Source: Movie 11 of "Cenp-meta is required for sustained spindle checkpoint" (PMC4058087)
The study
The authors film dividing neuroblasts in living third-instar Drosophila larval brains that lack Cenp-meta, reported to be the fly homolog of vertebrate Cenp-E, and test chromosome segregation and the spindle assembly checkpoint, which delays anaphase when kinetochores are not correctly attached.

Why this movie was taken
It follows cyclin B, a target of the ubiquitin ligase APC/C, as a live readout of APC/C activity in a cenp-metaΔ (null) mutant neuroblast; a separate movie shows wild type. Top left: GFP-cyclin B (green). Top right: RFP-Rod (red), a kinetochore marker. Bottom left: merge. Bottom right: clock in minutes, from -1.98 to 17.16; zero is probably nuclear envelope breakdown (defined in the methods as when Rod first becomes visible on kinetochores), but this is not stated for the movie. Spinning disk confocal, maximum projections of seven 1-µm steps, one frame every 20 s, at 21°C. No scale bar is seen in the frames shown.

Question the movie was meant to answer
How do the level and location of cyclin B change over time during mitosis in a cell without Cenp-meta, relative to the behaviour of the kinetochores?

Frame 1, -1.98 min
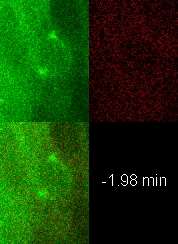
This neuroblast, a neural stem cell of the larval brain, is about to enter mitosis. Cyclin B activates Cdk1 to drive that entry and must later be destroyed so the cell can leave. The APC/C tags it for destruction, but kinetochores lacking proper microtubule attachment keep the checkpoint on and hold the APC/C back. Rod, part of the RZZ complex, gathers on such kinetochores, helps recruit dynein and Mad1-Mad2, and in other fly cells is carried poleward along the spindle once microtubules attach. Cenp-meta, a kinesin-like kinetochore motor, is missing here. If chromosomes then fail to attach or align, the checkpoint should preserve cyclin B; whether it does, and for how long, is what the two reporters test.

The cell now looks to be in late prophase. GFP-cyclin B is concentrated at two well-separated spots, almost certainly the duplicated centrosomes on opposite sides of the nucleus, with weaker signal in the cytoplasm. A faint rim curving from one centrosome around a slightly dimmer interior suggests that the envelope still largely excludes cyclin B. RFP-Rod marks no kinetochores yet, as expected before envelope breakdown. Neighbouring cells also contain GFP-cyclin B, so their glow must be discounted when judging this cell's level.

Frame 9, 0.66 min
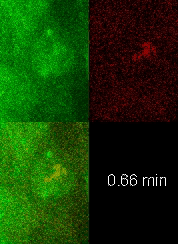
The neuroblast has entered mitosis, in two steps. First, cyclin B moved into a still-intact nucleus: within about a minute the nucleus changed from slightly dim to a sharply bounded disc brighter than the surrounding cytoplasm. Such fast import, known from other cells to accompany Cdk1 activation, would bring the kinase to the chromatin and lamina. RFP-Rod then appeared, barely detectable at -0.33 min and already clear at 0.00 min, which supports zero being envelope breakdown. The nuclear disc is now blurring at its edge, probably as the envelope becomes permeable and cyclin B spreads out; this redistribution need not mean destruction.

Rod forms an irregular cluster between the centrosomes but off to one side, so the kinetochores recruit RZZ without Cenp-meta. They are probably still mostly unattached and able to signal to the checkpoint. Cyclin B persists at the centrosomes, though more weakly at one, and a faint patch overlapping Rod may be kinetochore-bound cyclin B.

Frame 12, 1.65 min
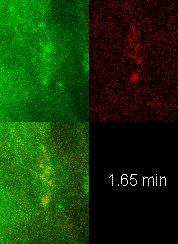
The neuroblast is building its spindle, and microtubules have probably begun to capture chromosomes. The centrosomes move steadily apart, by about a third, as spindle forces push or pull them. The nuclear disc of cyclin B dissolves, and what remains stands out as a narrow, spindle-shaped zone between the poles, so cyclin B is probably associating with the forming spindle. This still looks like redistribution, with no clear sign of destruction.

Rod's compact cluster breaks up and spreads along the pole-to-pole axis, and a bright focus now sits beside one centrosome. That focus could be kinetochores drawn poleward by dynein; in vertebrate cells, Cenp-E normally carries such chromosomes back to the equator. Alternatively, some Rod may be streaming off attached kinetochores toward the poles, and these frames cannot separate the two. A brighter cyclin B patch in mid-spindle overlaps Rod, strengthening the case for a kinetochore-associated pool. The extra cyclin B dot beside one pole has no clear identity.

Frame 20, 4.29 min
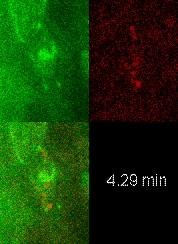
The neuroblast now gathers cyclin B midway between the poles, probably on or around chromosomes congressing toward the equator, without Cenp-meta. The faint mid-spindle patch condenses within about a minute into a bright, irregular cluster, strongest near 3.3 min, then loosens and dims slightly by 4.29 min. Cytoplasmic signal shows no clear fall, so APC/C-driven destruction has probably not begun in earnest. The poles move about a seventh farther apart by 2.31 min and then stop, suggesting a nearly established spindle.

The strong Rod focus stays beside one pole throughout. Mid-spindle kinetochores hold more Rod in total until about 3 min, then less, and weak Rod comes and goes toward the other pole. The focus's persistence fits chromosomes stranded at a pole, whose unattached kinetochores would keep the checkpoint active, but Rod delivered by poleward streaming could also build up there. That focus carries little cyclin B, and the cyclin B cluster overlaps Rod less and less. Cyclin B may therefore sit on chromatin or central spindle microtubules. A kinetochore pool, reported in fly S2 cells (PMC6706241), is still possible, because kinetochores that have shed Rod could keep cyclin B.

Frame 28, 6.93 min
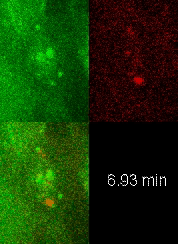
The neuroblast appears to be in a metaphase-like state with probably one or more chromosomes left at a pole. Mid-spindle Rod flickers as short streaks along the spindle axis and then fades to about a quarter by 6.93 min, while the focus beside the near pole stays strong. In other fly cells, attached kinetochores lose Rod by poleward streaming, so equatorial chromosomes are probably attaching. A smaller Rod focus also forms beside the far pole, distinct from 4.62 to 5.94 min, dipping at 6.60 min and present again at 6.93 min. Streaming probably reaches both poles, then. The near focus usually holds two to four times as much Rod and is never lost, so unattached kinetochores stranded there probably add to what streams in.

Cyclin B's equatorial cluster resolves into two round clumps lying side by side across the spindle, not along it, so this is not sister separation. They carry little Rod, which favours chromatin or the central spindle over Rod-rich kinetochores. Cyclin B also persists at the poles, and the cytoplasm shows no clear fall beyond possible bleaching. The APC/C is therefore probably still restrained, as an active checkpoint would predict.

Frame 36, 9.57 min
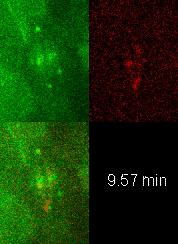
The neuroblast is still held before anaphase, and its kinetochores are changing rather than settling. The stranded Rod focus stays compact until about 8.25 min, then dims and by 9.24 min draws out along the spindle axis, its tip toward the equator. Mid-spindle Rod, almost absent at 7.26 min, returns from 8.58 min: at 8.91 min it forms two lines running along the spindle past the cyclin B clumps, and at 9.57 min a bright spot sits on one clump. Lines like these look like Rod streaming poleward, so some equatorial kinetochores are probably losing attachment and reloading Rod, or arriving late. The stretched focus may be a polar chromosome being pulled or partly captured, or part of the same streaming; chromosomes themselves are unlabelled.

The far pole's Rod is strong at 7.26, 8.25 and 8.91 min, missing at 8.58 min and gone by 9.57 min. Such coming and going suits bursts of streaming better than a stranded chromosome, unlike the near focus, which never disappears.

Cyclin B remains at the poles and in the two side-by-side clumps. Signal around the spindle falls no faster than in neighbouring cells, so the APC/C is probably still largely restrained, as the remaining Rod-positive kinetochores would predict.

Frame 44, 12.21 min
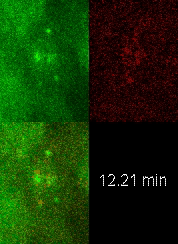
The neuroblast is still in a prolonged, metaphase-like state: the poles rock and come slightly closer together, and cyclin B stays in its two clumps, so anaphase has not begun. The stranded Rod focus weakens unevenly, dimming at 10.89 and 11.88 min and recovering at 11.55 min. Cyclin B at that pole dims and recovers in the same frames, and the extra cyclin B dot nearly vanishes from 10.56 to 11.88 min, so this side of the spindle is probably rocking out of the imaged depth. Even at its 11.55 min recovery the focus holds only about 70% of its earlier Rod, so its kinetochores may also be gaining microtubules and shedding Rod, or the reporter is bleaching. The focus stays close to its pole, so the stretching at 9.57 min did not lead to clear congression.

Mid-spindle Rod becomes faint, shifting streaks and grains, and by 12.21 min it lies around both clumps. This fits continued loading and poleward streaming, so checkpoint signalling is probably weaker but not off.

Around the spindle, cyclin B now falls by roughly a tenth relative to neighbouring cells, while the opposite pole keeps its signal. A slow leak through a partly restrained APC/C is the likely reading, although spindle tilt could contribute.

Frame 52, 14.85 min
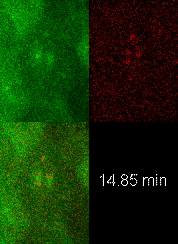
The APC/C has probably begun destroying cyclin B quickly, with the spindle poles first. Cyclin B fades at both centrosomes from 12.54 min and is lost at the far one by 13.86 min and at the other by about 14.5 min, while neighbouring cells keep most of their signal, so general bleaching cannot explain it. Rod stays bright beside the far pole, so that pole has not simply left the imaged depth. The order fits fly embryos but not fly S2 cells, where the centrosomal pool lasts longest (PMC6706241), nor the study's wild-type neuroblast, whose poles keep cyclin B while its equatorial pool fades. The two equatorial clumps stay bright until about 13.5 min, then dim by over a quarter by 14.85 min. Signal around the spindle falls with them, by about 14% per minute relative to the neighbours.

Rod shifts its balance too. The long-lived focus weakens and is barely detectable from 13.86 min, perhaps as its kinetochores finally attach, while a compact focus builds up beside the opposite pole. That could be streamed Rod or a stray chromosome; if the latter, fast cyclin B loss is starting before every kinetochore is settled. By 14.85 min Rod grains flank the clumps along the spindle axis, as aligned sister kinetochores would. The clumps still lie side by side, so anaphase is not visible.

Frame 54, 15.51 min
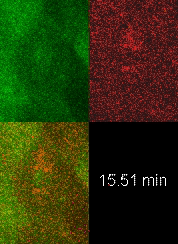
The neuroblast has entered anaphase. At 15.18 min Rod-bearing kinetochores form groups on opposite sides of the cyclin B clumps, and by 15.51 min these have moved clearly farther apart along the spindle axis, as expected once APC/C activity frees sister chromatids.

Cyclin B is still visible in both clumps as the Rod groups part, then falls to a faint trace between them within 20 s. Neighbouring cells keep their signal, so this is probably rapid destruction of the last concentrated pool. That trace stays between the kinetochores, arguing further against a kinetochore-bound pool.

Rod now marks the kinetochores more clearly. In other fly cells it returns to them in anaphase, so this need not signal a checkpoint, and the raised background prevents measuring the increase. One group is compact, whereas the other is larger and stretches toward the pole that kept a Rod focus. Both sisters of a stray chromosome may be going to that pole, but unlabelled chromosomes leave this unproven.

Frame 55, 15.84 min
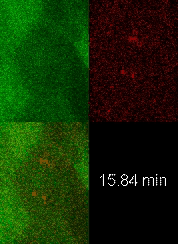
The neuroblast is moving its separated chromosomes farther poleward, with cyclin B now essentially gone from the spindle. In 20 s the two Rod-marked kinetochore groups draw clearly farther apart, and no distinct Rod focus remains between them, so no lagging chromosome is evident, though one with little Rod would be missed. Shortening kinetochore microtubules probably drive this, with spindle elongation possibly contributing, but the poles are no longer marked.

The last cyclin B trace between the groups disappears, leaving an even, dim cell beside brighter neighbours. This fits continued APC/C activity and falling Cdk1 activity, which would prepare the cell for mitotic exit.

One Rod group resolves into two foci side by side. The other draws in to a short bar with weak grains around it, so its poleward stretch may have been leading kinetochores that the rest are now joining. That softens, but does not exclude, my suggestion of missegregated sisters. The drop in overall Rod background makes any change in Rod loading unreadable.

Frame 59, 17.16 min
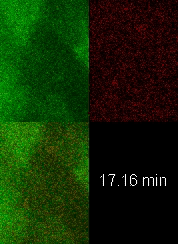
The neuroblast is finishing the separation of its chromosomes and moving toward mitotic exit. The two kinetochore groups keep drawing apart without a visible pause, ending about 1.7 times as far apart, along an axis that tilts. Spindle elongation probably now adds to poleward pulling, but the poles are unmarked. No furrow or re-formed nuclei can be seen.

Rod fades to a weak, blurred patch in each group. In other cells the RZZ complex leaves kinetochores late in mitosis, though bleaching or focus drift could contribute; the brief brightening at 16.83 min lifts the whole background and is not reloading.

The cell loses about another third of its remaining cyclin B signal beside bright, steady neighbours, so the cytoplasmic pool was not fully cleared at 15.84 min, and APC/C activity probably continues.

Overall, without Cenp-meta, cyclin B was largely retained while Rod-bearing kinetochores persisted, slipped slowly from about 9 min, and was then lost quickly, from poles before equator, around anaphase. The APC/C was therefore restrained, perhaps incompletely, and later released. In the study's wild-type neuroblast, kinetochores separate about 8 min after Rod appears, so anaphase here, at about 15 min, came nearly twice as late.

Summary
Cyclin B-Cdk1 drives this neuroblast into mitosis. Unattached kinetochores, which load Rod, restrain the APC/C until attachment lets it destroy cyclin B. Cyclin B first marks the centrosomes (-1.98 min), fills the nucleus just before Rod appears (around 0 min), then spreads onto the forming spindle. It gathers at mid-spindle, peaking near 3.3 min and resolving into two clumps lying across the spindle by 6.93 min. A strong Rod focus stays beside one pole from about 1.65 min, stretches at 9.57 min and is barely detectable by 13.86 min, consistent with a stranded chromosome. Rod also comes and goes at the far pole and in mid-spindle, suggesting continuing attachment and streaming. From about 9 min cyclin B around the spindle slips slowly relative to neighbouring cells. It leaves the poles between 12.54 and about 14.5 min, and the clumps and cytoplasm fall fast after about 13.5 min. Kinetochore groups separate from 15.18 min, the last local cyclin B disappears by 15.84 min, and the groups are far apart with weak Rod at 17.16 min. Mitotic exit was not seen.

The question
Largely yes. Without Cenp-meta, cyclin B stayed at poles and mid-spindle while Rod persisted near a pole (4.29 and 9.57 min), with no loss beyond that of neighbours until about 9 min. It then fell by about 3% per minute until 13.2 min, and by about 14% per minute to anaphase (12.21 to 15.51 min). The slow phase suggests that the checkpoint restrained the APC/C but leaked, although spindle tilt could contribute. Some Rod remained near the opposite pole as fast loss began, so release before every kinetochore attached is possible but unproven. In the study's wild-type movie, equatorial cyclin B is steady until about 4.3 min and falls over about 3.5 min to anaphase near 8 min. The mutant cell is therefore delayed nearly twofold. This is one cell of each kind, and chromosomes and attachment are unlabelled.

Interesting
1. Cyclin B forms two equatorial clumps that poorly match Rod, are flanked by Rod grains at 14.85 min, and lie between the separating kinetochores. They could be chromatin, central spindle microtubules, or a ring seen edge-on. The wild-type cell also shows a ring-like equatorial pool late in metaphase, after an earlier plate that overlaps Rod closely, so the clumps need not be a mutant feature. I am confident of the pattern, not its identity. Histone and tubulin markers, with higher-resolution imaging in wild type and mutant, would test this.

2. Cyclin B disappears from the poles before the equator, as in fly embryos. S2 cells do the opposite (PMC6706241), and in the wild-type neuroblast the poles keep cyclin B until about 7.6 min, as the equatorial pool fades. Destruction may start at centrosomes here, or the polar pool may detach during the long delay. I am moderately confident of the order, since neighbours kept their signal and Rod stayed visible at the far pole. A cyclin B lacking its destruction box, photobleaching recovery, and counts across cells would test it.

3. The near-pole Rod focus is probably stranded kinetochores. In another cenp-metaΔ neuroblast of the study (Movie 8), a polar Rod focus also carries the checkpoint kinase BubR1, keeps it as the other kinetochores separate, and stays with one daughter group; in the wild-type counterpart (Movie 7) BubR1 stays central while Rod spreads to both poles. I am moderately confident, because the present cell has no BubR1 or centromere marker, and its focus fades before anaphase. Filming BubR1 or Spc25 together with cyclin B would show whether cyclin B falls while such kinetochores remain.

